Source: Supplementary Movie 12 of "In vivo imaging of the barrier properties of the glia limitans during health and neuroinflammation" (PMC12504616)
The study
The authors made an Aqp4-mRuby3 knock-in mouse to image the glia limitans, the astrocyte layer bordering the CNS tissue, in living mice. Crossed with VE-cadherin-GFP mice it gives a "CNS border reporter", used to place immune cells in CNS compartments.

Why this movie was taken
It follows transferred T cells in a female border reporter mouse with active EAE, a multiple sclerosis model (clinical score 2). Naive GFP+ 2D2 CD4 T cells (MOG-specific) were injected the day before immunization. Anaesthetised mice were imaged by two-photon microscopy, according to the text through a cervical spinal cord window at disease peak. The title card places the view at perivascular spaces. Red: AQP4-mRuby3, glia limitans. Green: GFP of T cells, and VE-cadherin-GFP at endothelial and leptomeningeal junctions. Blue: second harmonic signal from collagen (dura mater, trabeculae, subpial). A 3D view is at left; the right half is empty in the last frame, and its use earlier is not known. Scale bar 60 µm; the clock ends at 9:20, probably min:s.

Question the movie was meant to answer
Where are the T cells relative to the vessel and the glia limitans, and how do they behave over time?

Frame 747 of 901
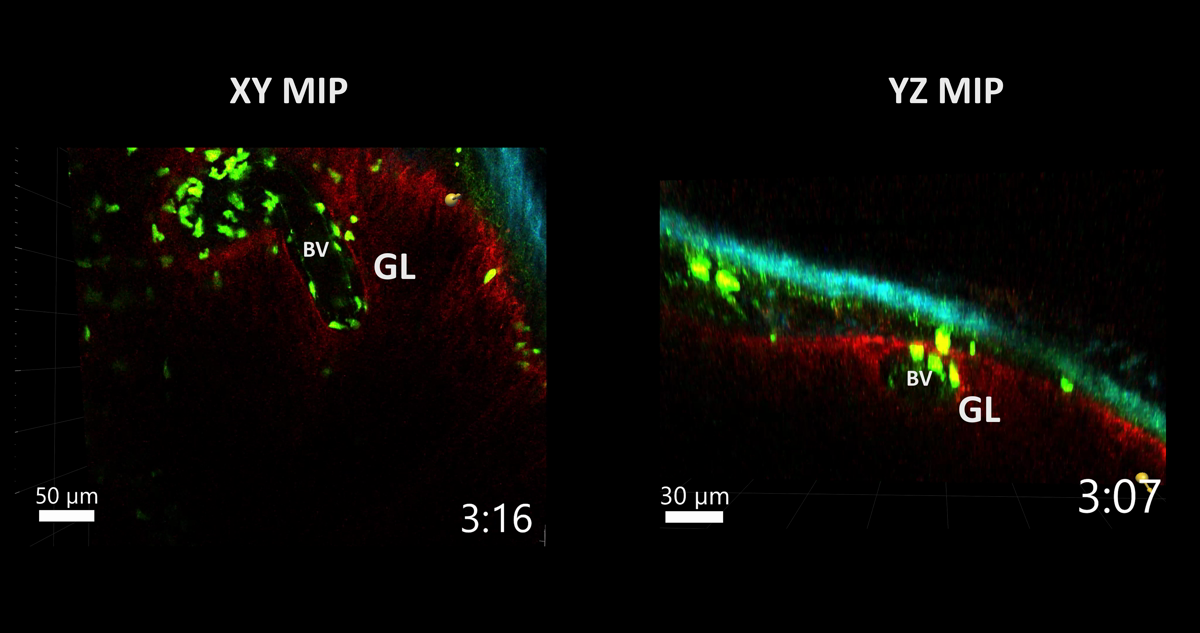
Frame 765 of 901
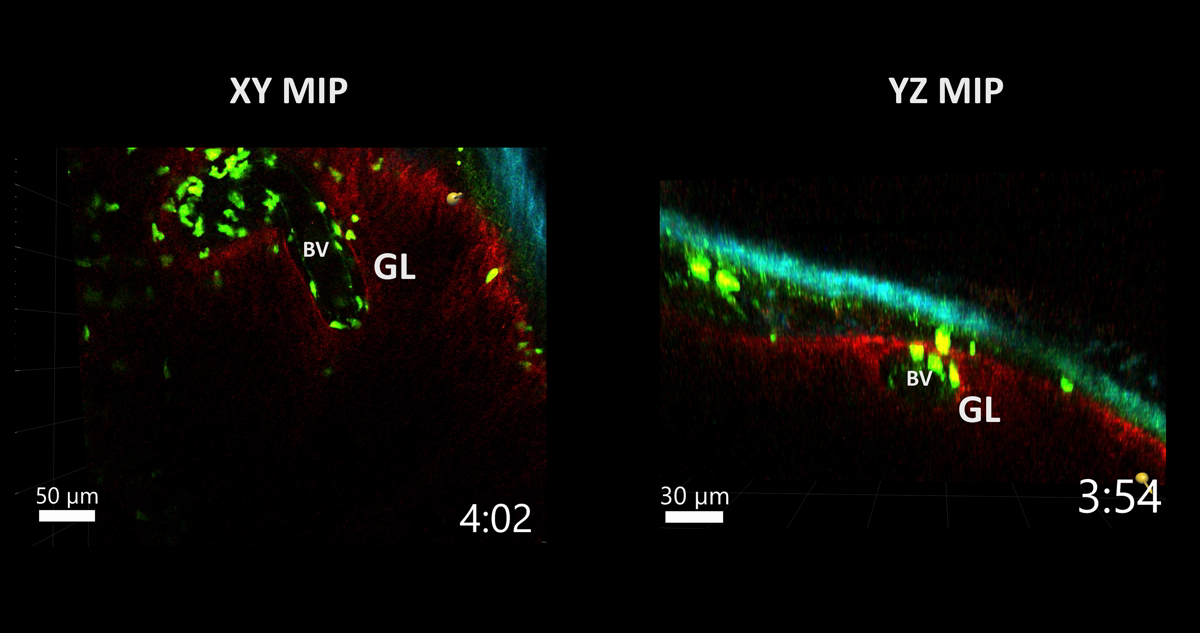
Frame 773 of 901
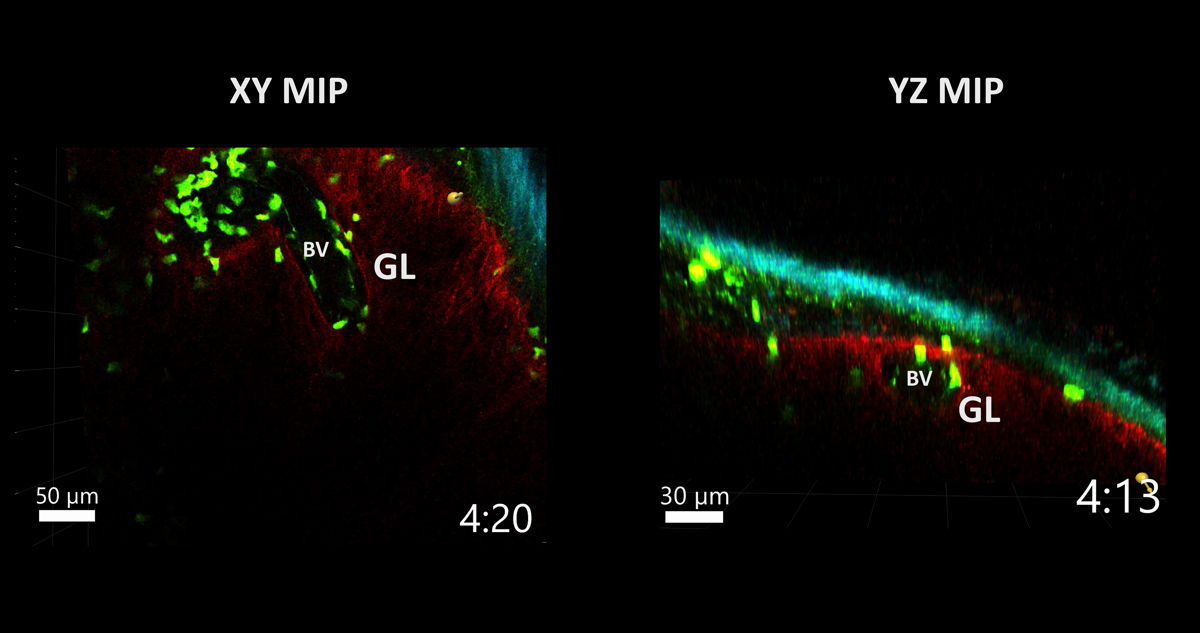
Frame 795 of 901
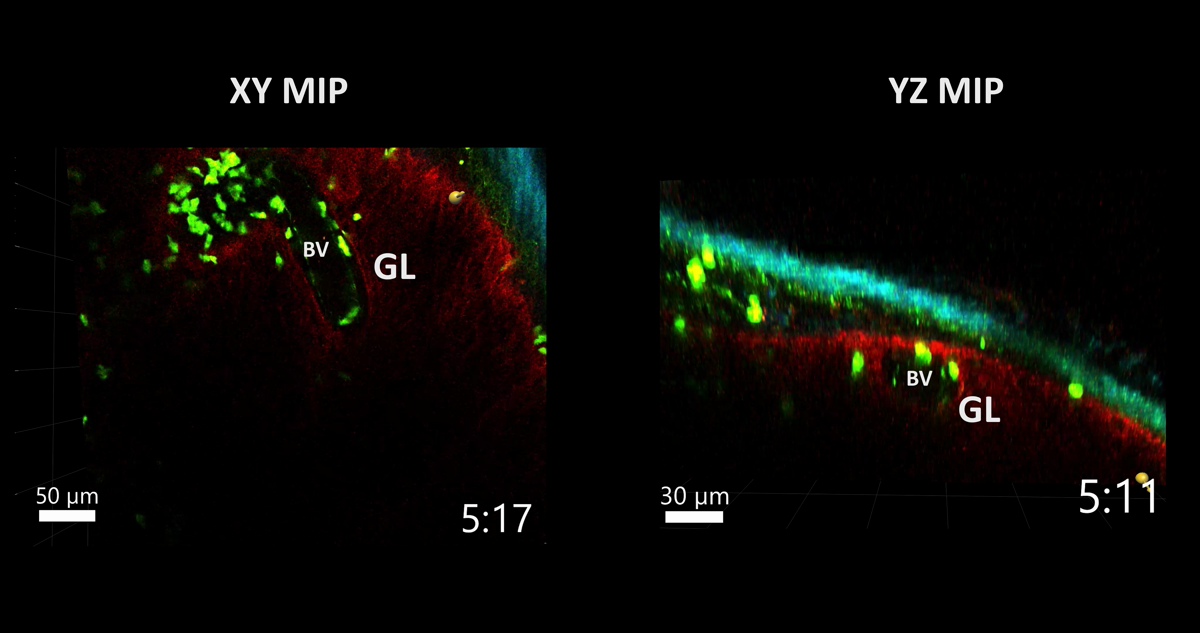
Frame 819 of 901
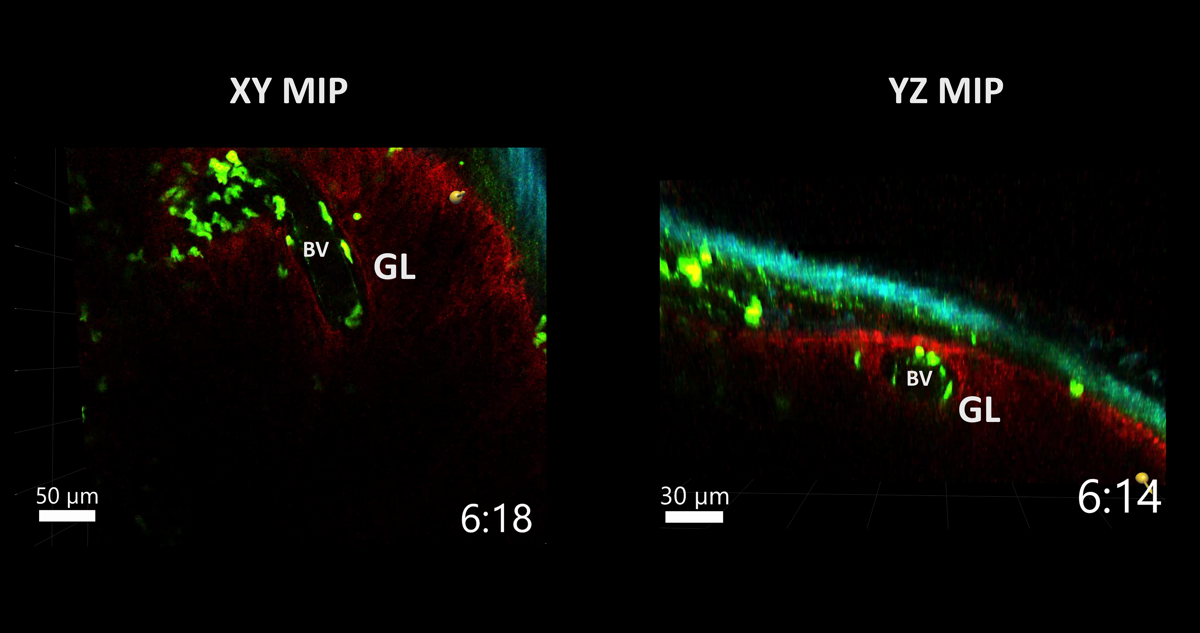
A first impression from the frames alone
A T cell crawls persistently parallel to the vessel, about 12 µm outside its AQP4 sheath. Seen: across successive volumes one T cell moves away from the cord surface, parallel to the vessel, for roughly 24 µm at near 8 µm/min. In the depth view a T cell at a similar distance lies outside the AQP4 ring and beneath the surface AQP4 layer. Unlike the T cells in the border spaces, which shuffle locally, its path is nearly straight. Inference: it may follow oriented structure, such as astrocyte processes, axon tracts or an unseen capillary, so entry beyond the glia limitans could change T cell behaviour from local patrol to guided migration. Only one cell shows this, and identity is inferred across steps of about a minute.

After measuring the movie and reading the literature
One T cell crawls straight inside spinal tissue
In a mouse with an MS-like disease, one T cell outside the sheath of a vessel crawls about 21 to 34 µm in a nearly straight line while drifting away from that vessel, which fits the source paper's own finding that T cells below the tissue border move faster and straighter.

What cannot be shown comes first. Neither a guide nor a change of behaviour on entry can be tested here: there is no myelin, axon, laminin or plasma label, and no crossing is seen. Automatic tracking does not robustly set this cell apart from border cells: fast, straight windows number 0 to 11 across nine settings, the cell drops out at the tightest link limit, and border tracks qualify at the loosest.

What is seen is one T cell, in one movie, outside the AQP4 sheath of the labelled venule. The series holds only about nine real volumes a minute apart. Over four of them the cell moves 21 µm with straightness 0.99 at 6.9 µm/min; a fainter fifth point extends this to 33 µm, 0.97 and 8.4 µm/min. Residual motion is too small to matter. The depth view shows one cell entering, brightening and leaving its slab at a constant horizontal position, outside the vessel ring and under the surface AQP4 layer.

It does not run parallel to the vessel at 12 µm. The sheath is tilted 25-27°, the path 8-18°, and the distance grows from 8 to 15 and then 21 µm. Travel to greater depth is not shown either; the depth centroid shifts towards the surface, though clipping could cause that.

The AQP4 texture around the path is oriented -2 to 10° from vertical, closer to the path than the sheath is on the longer track. The sheath control reads correctly, but a second control was weak. This is compatible with aligned astrocyte processes and proves nothing.

The paper tracked at least 30 cells per compartment in score-2 mice and plots larger displacement, higher speed and higher directionality below the glia limitans (Fig. 9h), with the same pattern for CD8 cells in Fig. 10. It proposes migration along white matter tracts. Supplementary Fig. 8 gives positions only. The Movie 12 caption discusses only cells confined to the perivascular space. Straight Th1 runs are also published above the border, in the subarachnoid space.

Best reading: an ordinary motile parenchymal T cell, perhaps along aligned tissue, perhaps in a chance straight run. An unlabelled capillary is not excluded; guidance by this vessel is unlikely because the path leaves it. Interest is low because the source paper states and quantifies the effect; only this one unremarked example is left.

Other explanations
(1) Chance straight run of a persistent random walk, no guide: about as plausible as tract or process guidance as cause of the straightness; 3-4 steps cannot separate them, and apparently straight windows also occur in border positions. It does not conflict with the ordinary-motility reading.
(2) Unlabelled capillary or small perivascular space: about 12%. No second AQP4 ring or VE-cadherin line was seen along the path, but perivascular AQP4 can be lost in EAE and no plasma dye or laminin is present.
(3) Different cells linked across volumes: about 8%. The cell is isolated in its wedge and the depth view fits one cell crossing the slab; but the last point is faint and two steps exceed 10 µm, enough to break the link at a tight limit.
(4) Guidance by this vessel, outside its sheath: about 5%; distance nearly triples.
(5) Drift: under 2%; registered shift is too small.

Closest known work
PMC12504616 (source, opened): same cells, model and compartment, faster and straighter motion below the glia limitans, same white matter tract idea. Left as new: only that one such cell in Movie 12, not pointed out there, diverges from a venule.
PMC3206448 (opened): in EAE naive CD4 T cells enter CNS parenchyma, move about 0.13 µm/s (about 8 µm/min), and some follow inflammation-induced SHG fibres; activated CD4 cells show vessel-associated paths. Differs in brainstem or slices and visible fibres.
PMC6813462 (opened): Th1 cells run straight and rostro-caudally in the spinal SAS at EAE peak (4.9 µm/min, meandering index 0.52): straight runs also occur above the border.
PMC4268825 (opened): effector T cell speed and linearity in spinal meninges; not parenchyma.

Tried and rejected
Drift as cause (too small). Intermediate frames as extra time points (repeated volumes). Parallel travel at a constant 12 µm (path diverges). Travel to greater depth (centroid moves towards the surface, confounded by clipping). Border-versus-parenchyma contrast by automatic tracking: tried at 9 settings, not robust. Texture alignment: path region oriented near vertical, sheath control works, right-hand control weak; suggestive only. Movies 10, 13 and 14 viewed, not tracked. Searches gave no closer paper than the source.

